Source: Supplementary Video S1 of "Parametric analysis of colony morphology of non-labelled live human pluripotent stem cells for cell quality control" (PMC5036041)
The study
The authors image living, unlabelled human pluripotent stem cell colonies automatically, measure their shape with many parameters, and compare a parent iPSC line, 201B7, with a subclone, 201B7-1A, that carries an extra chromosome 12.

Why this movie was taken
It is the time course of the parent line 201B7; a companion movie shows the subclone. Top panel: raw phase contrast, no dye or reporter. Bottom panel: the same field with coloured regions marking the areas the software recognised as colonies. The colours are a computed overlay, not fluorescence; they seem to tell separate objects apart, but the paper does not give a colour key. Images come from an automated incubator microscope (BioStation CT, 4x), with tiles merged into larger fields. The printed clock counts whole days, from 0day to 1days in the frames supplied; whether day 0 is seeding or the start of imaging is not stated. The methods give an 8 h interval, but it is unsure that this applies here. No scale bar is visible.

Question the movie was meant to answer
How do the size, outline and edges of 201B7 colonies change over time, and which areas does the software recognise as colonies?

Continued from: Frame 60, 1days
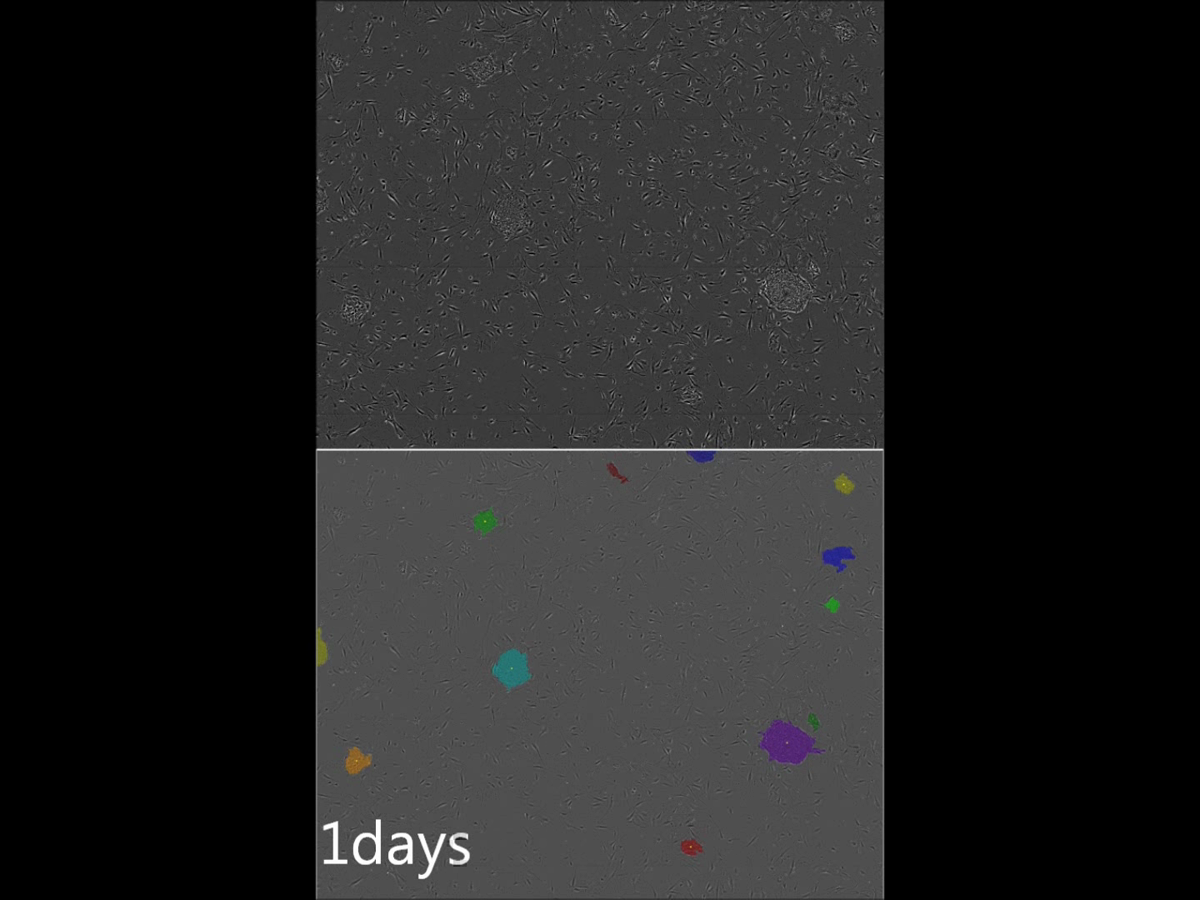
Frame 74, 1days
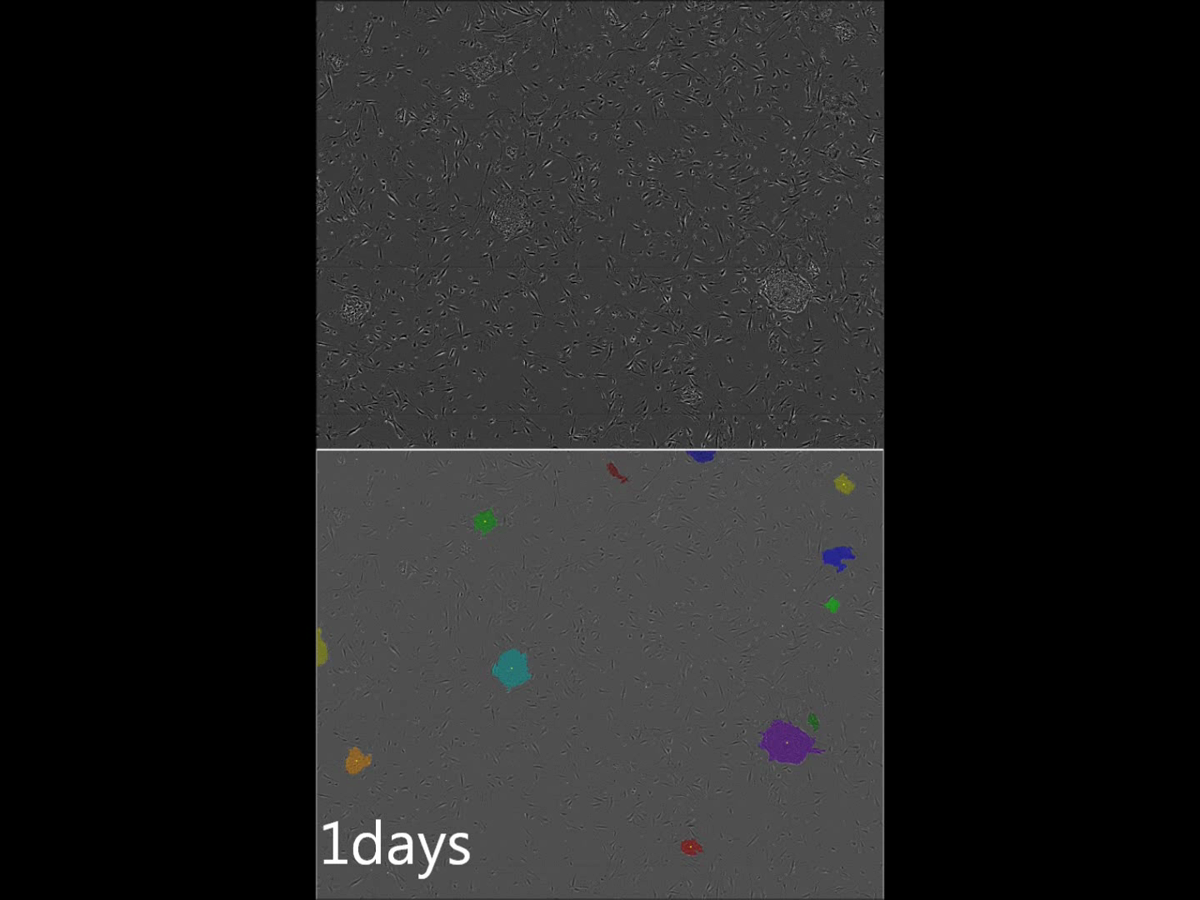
The 201B7 colonies show no spreading, division or fusion over this interval. All twelve marked objects keep their outlines, and the spindle-shaped cells between them hold the same positions, so this is most likely the day 1 recording still being held and adds nothing about growth rate.

The held image does show that the two biggest colonies differ in how their cells are packed. The largest has dense texture and a distinct border in phase, as expected of a cohesive group with strong junctions and a tensed rim. The mid-sized colony is fainter and blends into the surrounding cells, so it is probably thinner or more loosely packed. That could mean faster spreading relative to division, or feeders mingling at its edge; differentiation is possible but cannot be judged without a marker. If division catches up, its cells should pack more tightly and its border sharpen in later recordings.

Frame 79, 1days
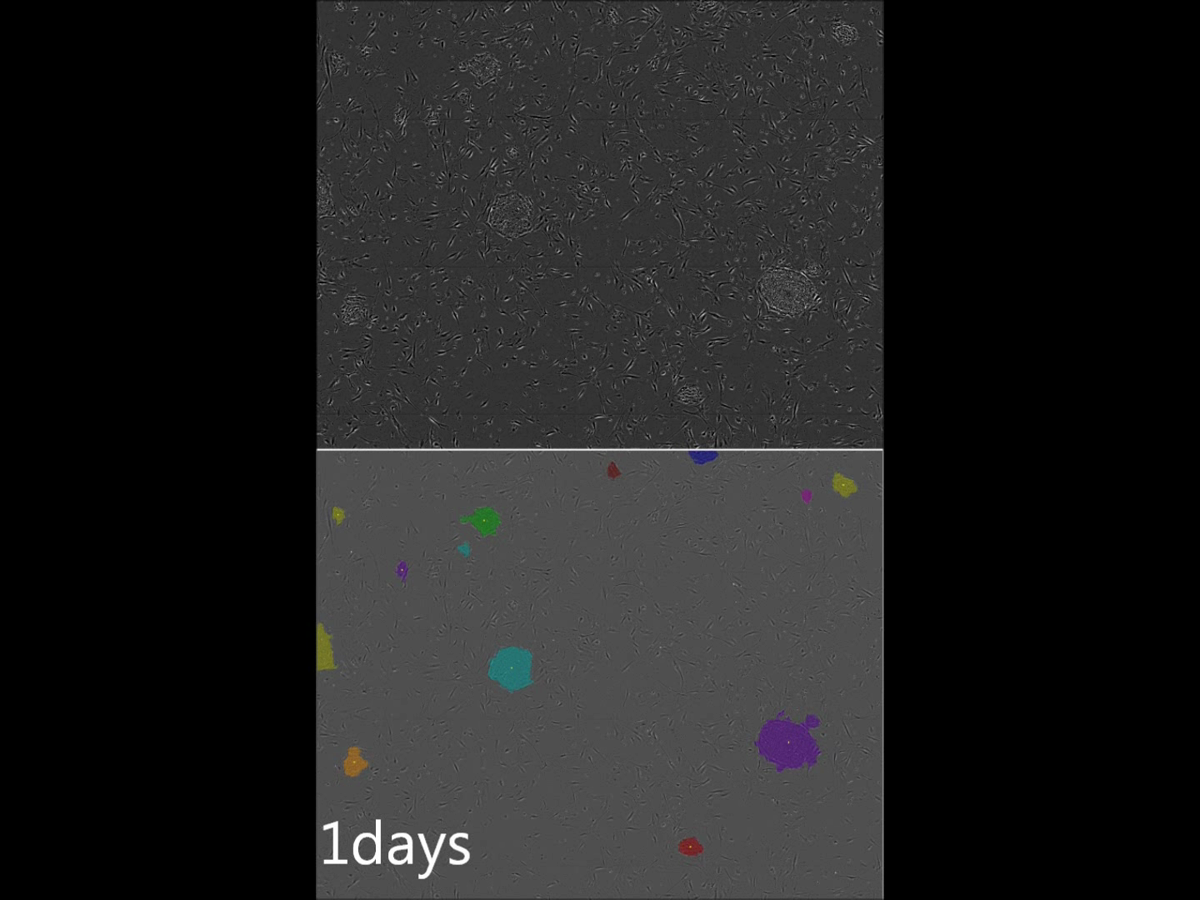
The colonies have grown again, and the rearranged spindle-shaped cells confirm a new recording. The largest, mid-sized and upper colonies and the one at the left edge cover more area, while the lower-left colony has hardly changed. The largest has become less elongated. The mid-sized colony is again about 45% larger yet its texture and border are clearer, which makes differentiation a less likely reason for its earlier faintness. Division may be filling the sheet as it spreads, but the largest colony's texture also sharpened a little, so a change of focus may contribute.

Spindle-shaped cells now lie lengthwise against parts of the largest colony's rim, including the sector where its side tail was, so the expanding edge has probably met feeders there. Its mask includes the small neighbour through a narrow bridge, but an elongated, bright-edged cell seems to lie between them, and the neighbour still bulges separately. Junctional fusion is unproven.

Thirteen objects are marked. Four small ones appear, three of them from clusters already visible in phase, probably growing iPSC groups. The indented object and the small compact one are gone in phase as well as from the mask, leaving scattered spindle-shaped cells. That is easier to explain by feeders dispersing or dead clumps drifting off than by attached iPSCs.

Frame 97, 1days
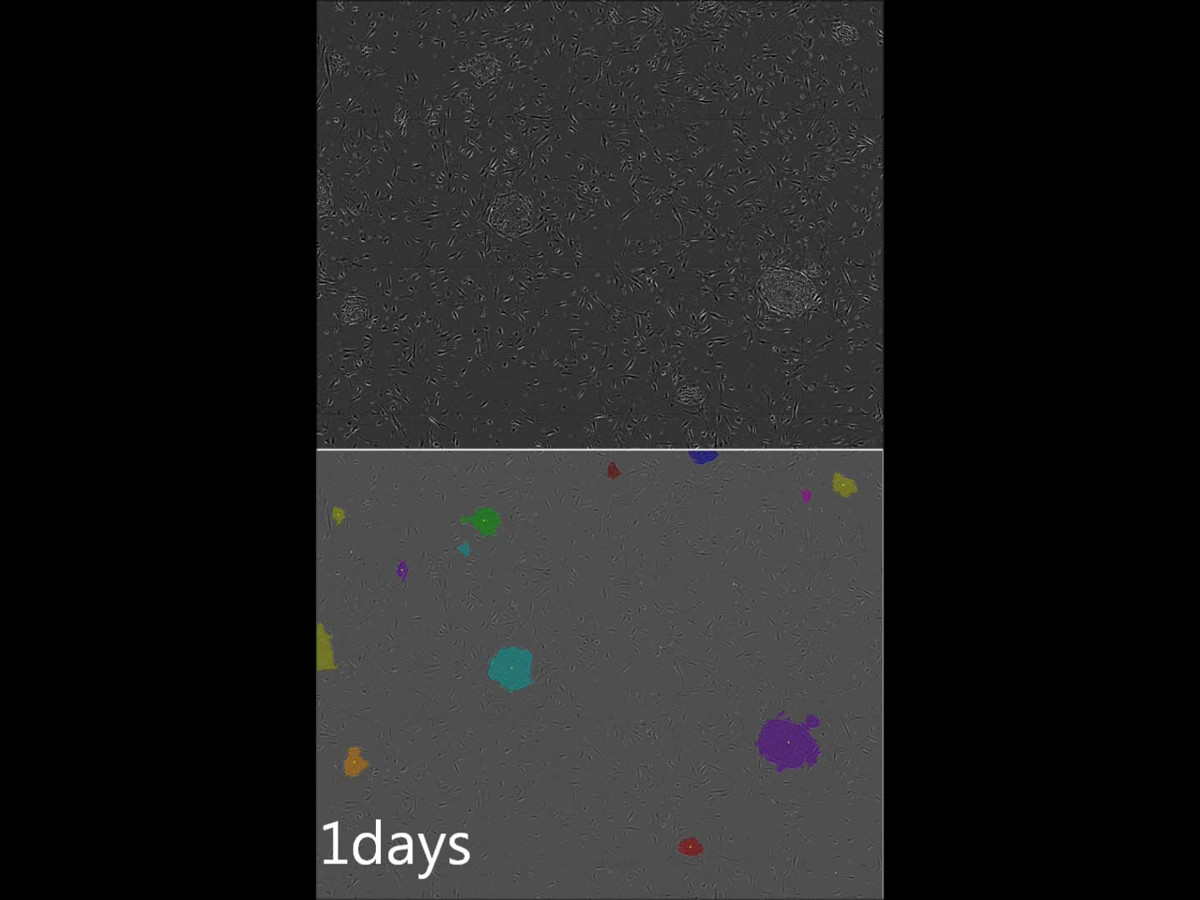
The 201B7 colonies show no spreading, division or fusion over this interval. All thirteen marked objects and the spindle-shaped cells between them stay in place, so this is most likely the same day 1 recording being held. The narrow bridge from the largest colony to its small neighbour is equally unchanged, so whether their cells are forming junctions or are still held apart by a feeder remains open.

The held image does show a small, rounded, granular cluster just above the mid-sized colony that stays unmarked. It has kept that place since the first recording and has slowly become larger and more distinct, so it is attached and probably a young iPSC group still too small or loose for the software to accept, though a few rounded feeders cannot be excluded. An absent mask therefore does not mean absent cells. The two objects lost at the start of this recording are different, because there the phase image shows only spindle-shaped cells.

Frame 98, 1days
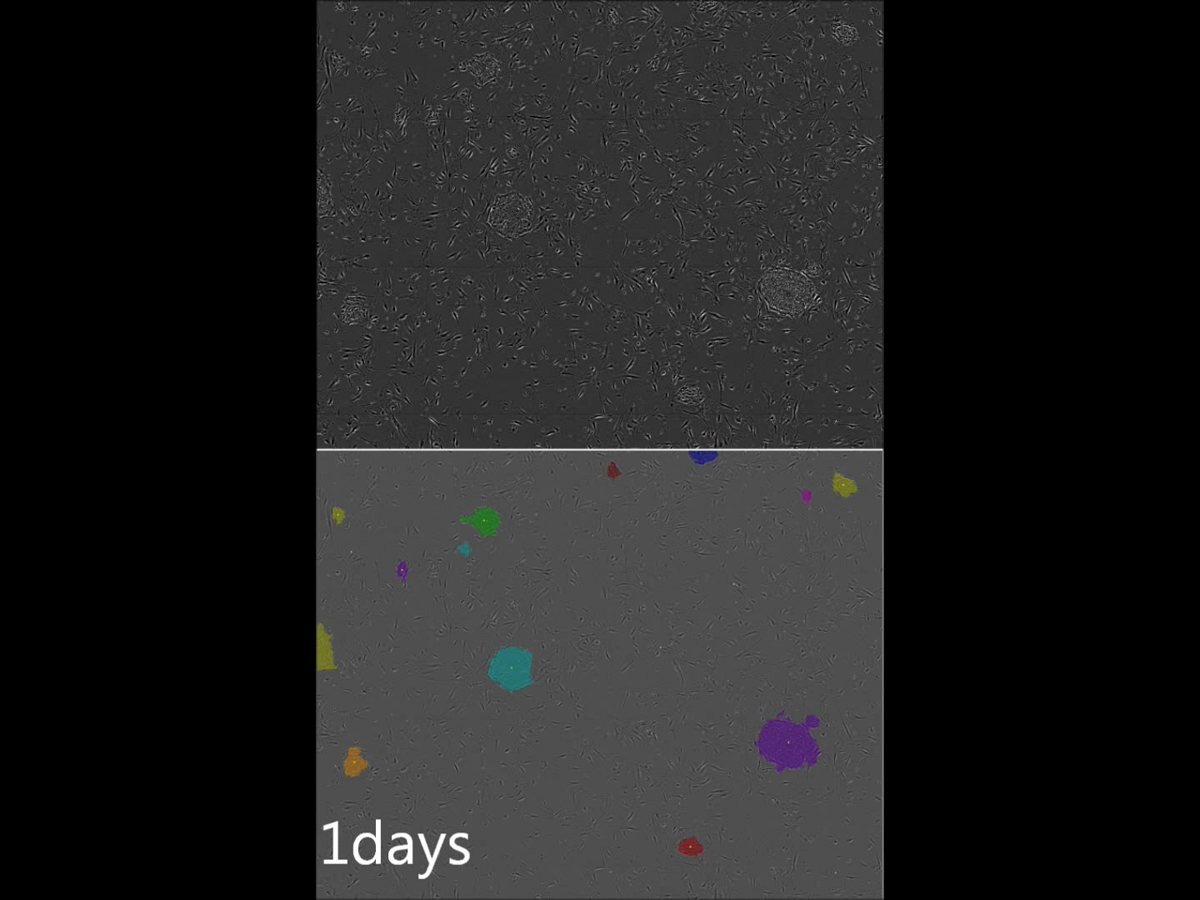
The 201B7 colonies show no spreading, division or fusion here. All thirteen marked objects keep their outlines, and the spindle-shaped cells between them keep their positions and orientations, so this is most likely still the same held day 1 recording and says nothing about growth rate or whether the largest colony is fusing with its small neighbour.

The held image does show that two smaller colonies, the upper one and the lower-left one, each carry a short side lobe on the mask, while their phase images look like compact, rounded groups. In the lower-left one the lobe covers cells lying elongated along the rim. The lobes are therefore more likely touching feeders or small clusters counted with the colony than iPSCs migrating out through loosened junctions. If iPSCs were leaving, the lobes should broaden and stay continuous with the colony in the next recording; if feeders are merely touching, they should vanish or move around the rim, unless the colony edge first grows over them.

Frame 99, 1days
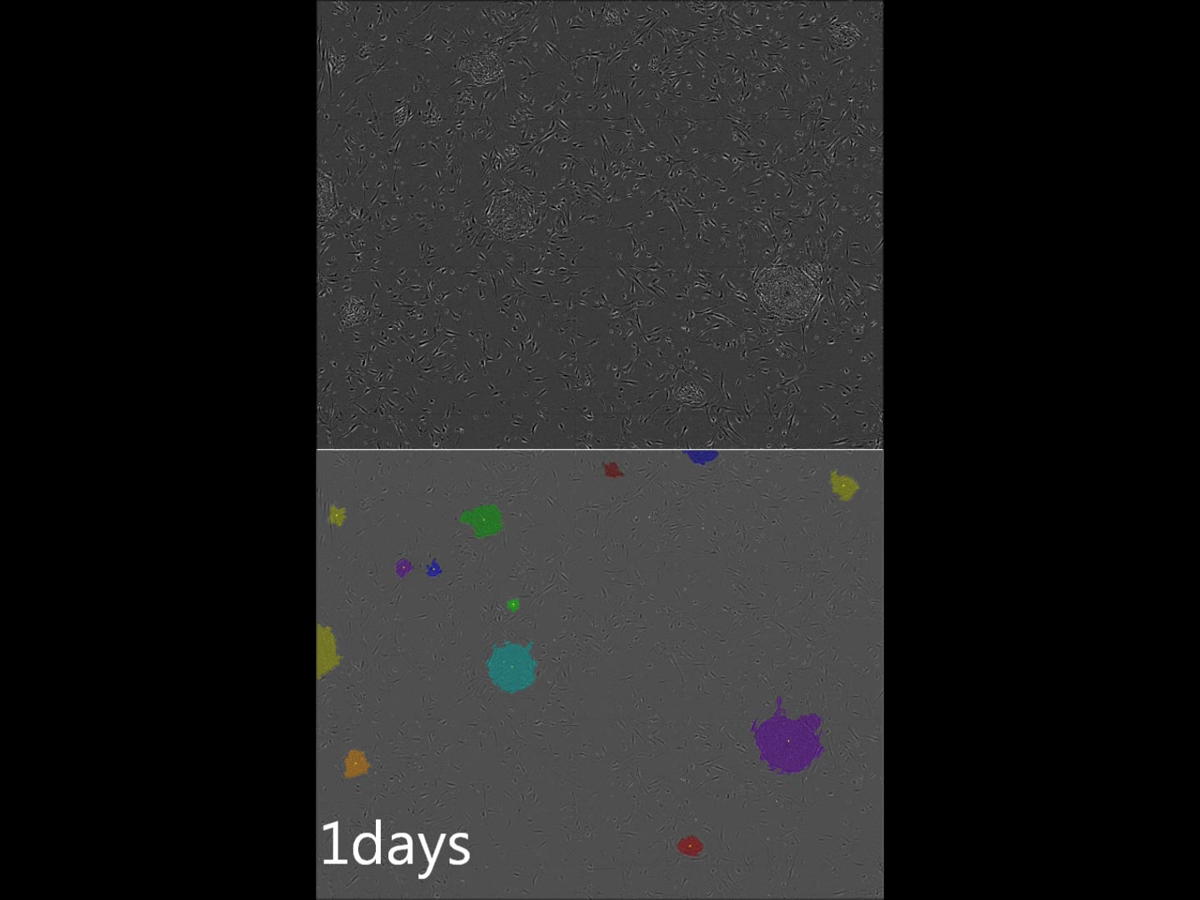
The 201B7 colonies have grown again and the spindle-shaped cells have rearranged, so this is a new recording. The largest, mid-sized, upper and left-edge colonies cover more area, probably through division and edge spreading, while the lowest colony has barely changed. The mid-sized colony gains about 25%, its smallest step so far, as expected if early flattening is giving way to growth by division. The small neighbour is larger and granular, which revives the iPSC reading, and it adjoins the largest colony along a wider front. A bright-edged seam, probably one or two elongated feeders, still runs between them, so contact is closer but fusion is not shown.

The two side lobes had different fates. The lower-left one has gone, as expected of touching feeders. The upper one has broadened into the colony body, so my touching-feeder reading now looks doubtful there; local iPSC spreading or a merging small cluster is more likely.

The largest colony's thin spikes lie where spindle-shaped cells touch its rim, and the longest extends a short hook seen before, so they are probably feeders. The cluster above the mid-sized colony is now recognised, supporting a growing iPSC group. Thirteen objects remain because two gains offset two losses, although one of the lost clusters is still visible in phase.

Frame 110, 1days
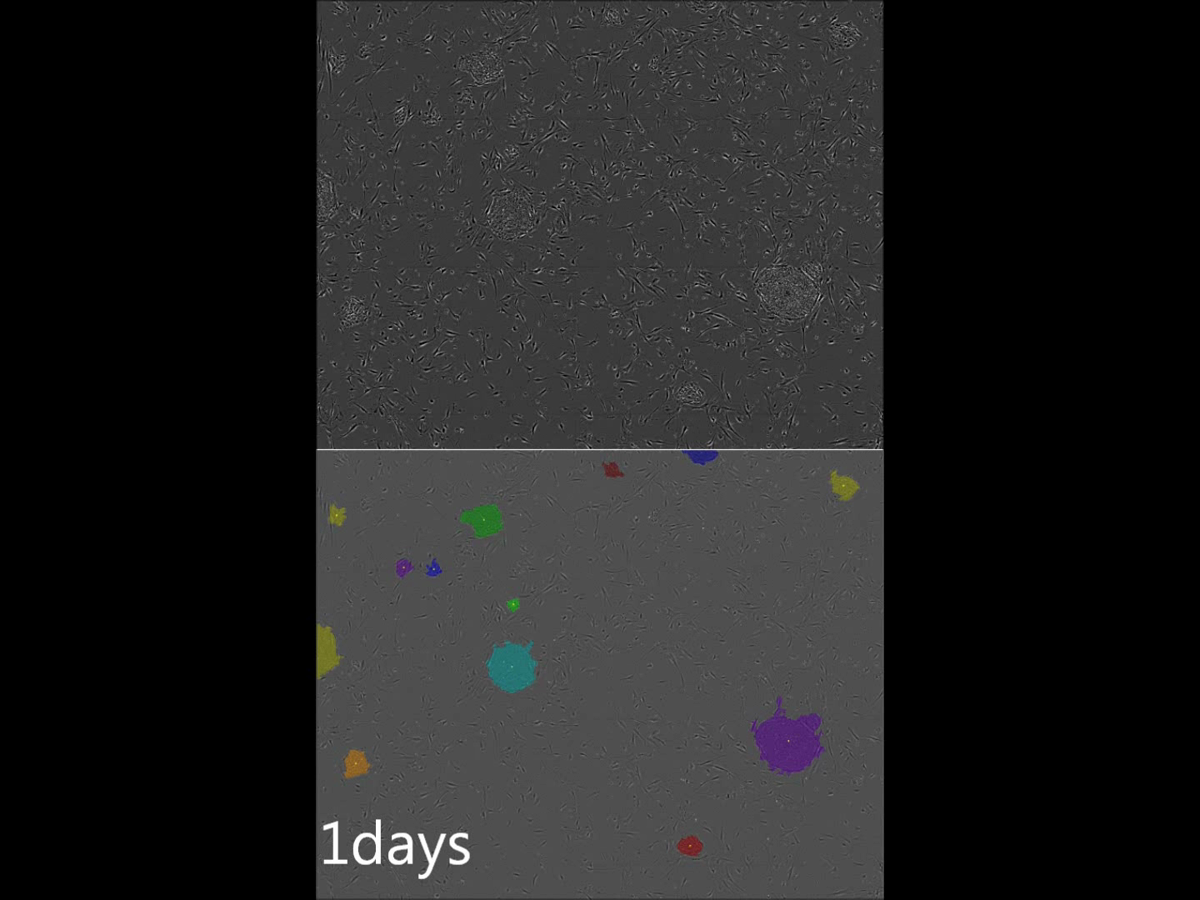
The 201B7 colonies show no spreading, division or fusion over this interval. All thirteen marked objects keep their outlines and the spindle-shaped cells keep their positions, so this is most likely the same day 1 recording being held. The seam and notch between the largest colony and its small neighbour are also unchanged. While that seam lasts, the two are better read as pressed together around a feeder than as one epithelium, although the phase image cannot exclude junctions at its ends.

The held image does help with the largest colony's longest spike, which is a thin stalk with a wider tip, only about as broad as a single spindle-shaped cell. That fits one or two feeders lying end to end against the rim better than a sheet of iPSCs advancing under tension, although a single migrating iPSC cannot be excluded without a marker. The mid-sized colony has a similar short spike on an otherwise rounded outline. Such contacts should become more frequent as colony perimeters lengthen among the feeders, so a more jagged mask need not mean weaker junctions or differentiation.

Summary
Human iPSCs grow as epithelial sheets: known E-cadherin junctions hold neighbours together, and a contractile actin ring anchored by large adhesions shapes the rim (PMC6802214). The movie appears to hold six recordings, three under each day label, so the stillness between them reflects held images. At day 0, small, separate 201B7 colonies sat among probable feeder cells, and the two clearest had bright, thick-looking rims. By the second recording those rims had faded and both colonies covered more area, suggesting that clumps flattened into sheets. Expansion continued through day 1, probably by spreading and division together, although individual divisions could not be resolved. The mid-sized colony's relative gain peaked late on day 0 and then fell. Its body stayed nearly round even when its mask gained corners. On day 1 spindle-shaped cells lay against the largest colony's rim, and it came to adjoin a small neighbour across a visible seam, so true fusion was not shown. The spindle-shaped cells rearranged between recordings throughout.

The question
The movie answers this partly. From the first to the last recording the mid-sized colony's recognised area grows about ninefold, the upper colony's about five- to sixfold, the largest's nearly fivefold including its neighbour, and the lowest's about two and a half fold. Main bodies stay compact and mostly rounded. Mask edges become more jagged: tails come and go, and the largest colony ends with spikes where spindle-shaped cells probably touch it. The software recognises six objects at first, then seven, nine, twelve, thirteen and thirteen. Most additions were visible in phase before recognition, some clusters lost their masks while still present, and two objects appeared and vanished within one recording, so this count is not colony formation. Without a scale or exact times, growth rates are only estimates.

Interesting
Spreading may outpace division early. If recordings are 8 h apart, six of them span 40 h. Human ES cell colonies elsewhere double in about 19 to 29 h (PMC5339810), which would give roughly 2.6- to 4.3-fold. The mid-sized colony far exceeds this, and its step gains fall from about twofold to 1.25-fold, as expected if flattening comes first (moderate confidence, since mask errors matter and the time is inferred). Three colonies in the companion subclone movie expand about 5- to 11-fold and also slow, so this pattern is not special to the parent line. Nuclear counts and confocal height would separate cell number from flattening.

Colonies expand unequally in one field. The lowest colony's gain is close to what division alone could give, so it need not be unhealthy; it may have started flatter, or differ in cell number, feeders or cell death. The difference is clear; its cause is a guess. Live nuclear tracking with a death dye, then OCT4 and NANOG staining, would test it.

Feeders may delay fusion. The largest colony and its growing neighbour press together, but an elongated feature, probably one or two feeders, lies between them in the last two recordings. Its identity is unproven. Labelling iPSCs and feeders differently and imaging E-cadherin would show whether junctions form once the feeder is displaced, and whether the spikes are feeders.

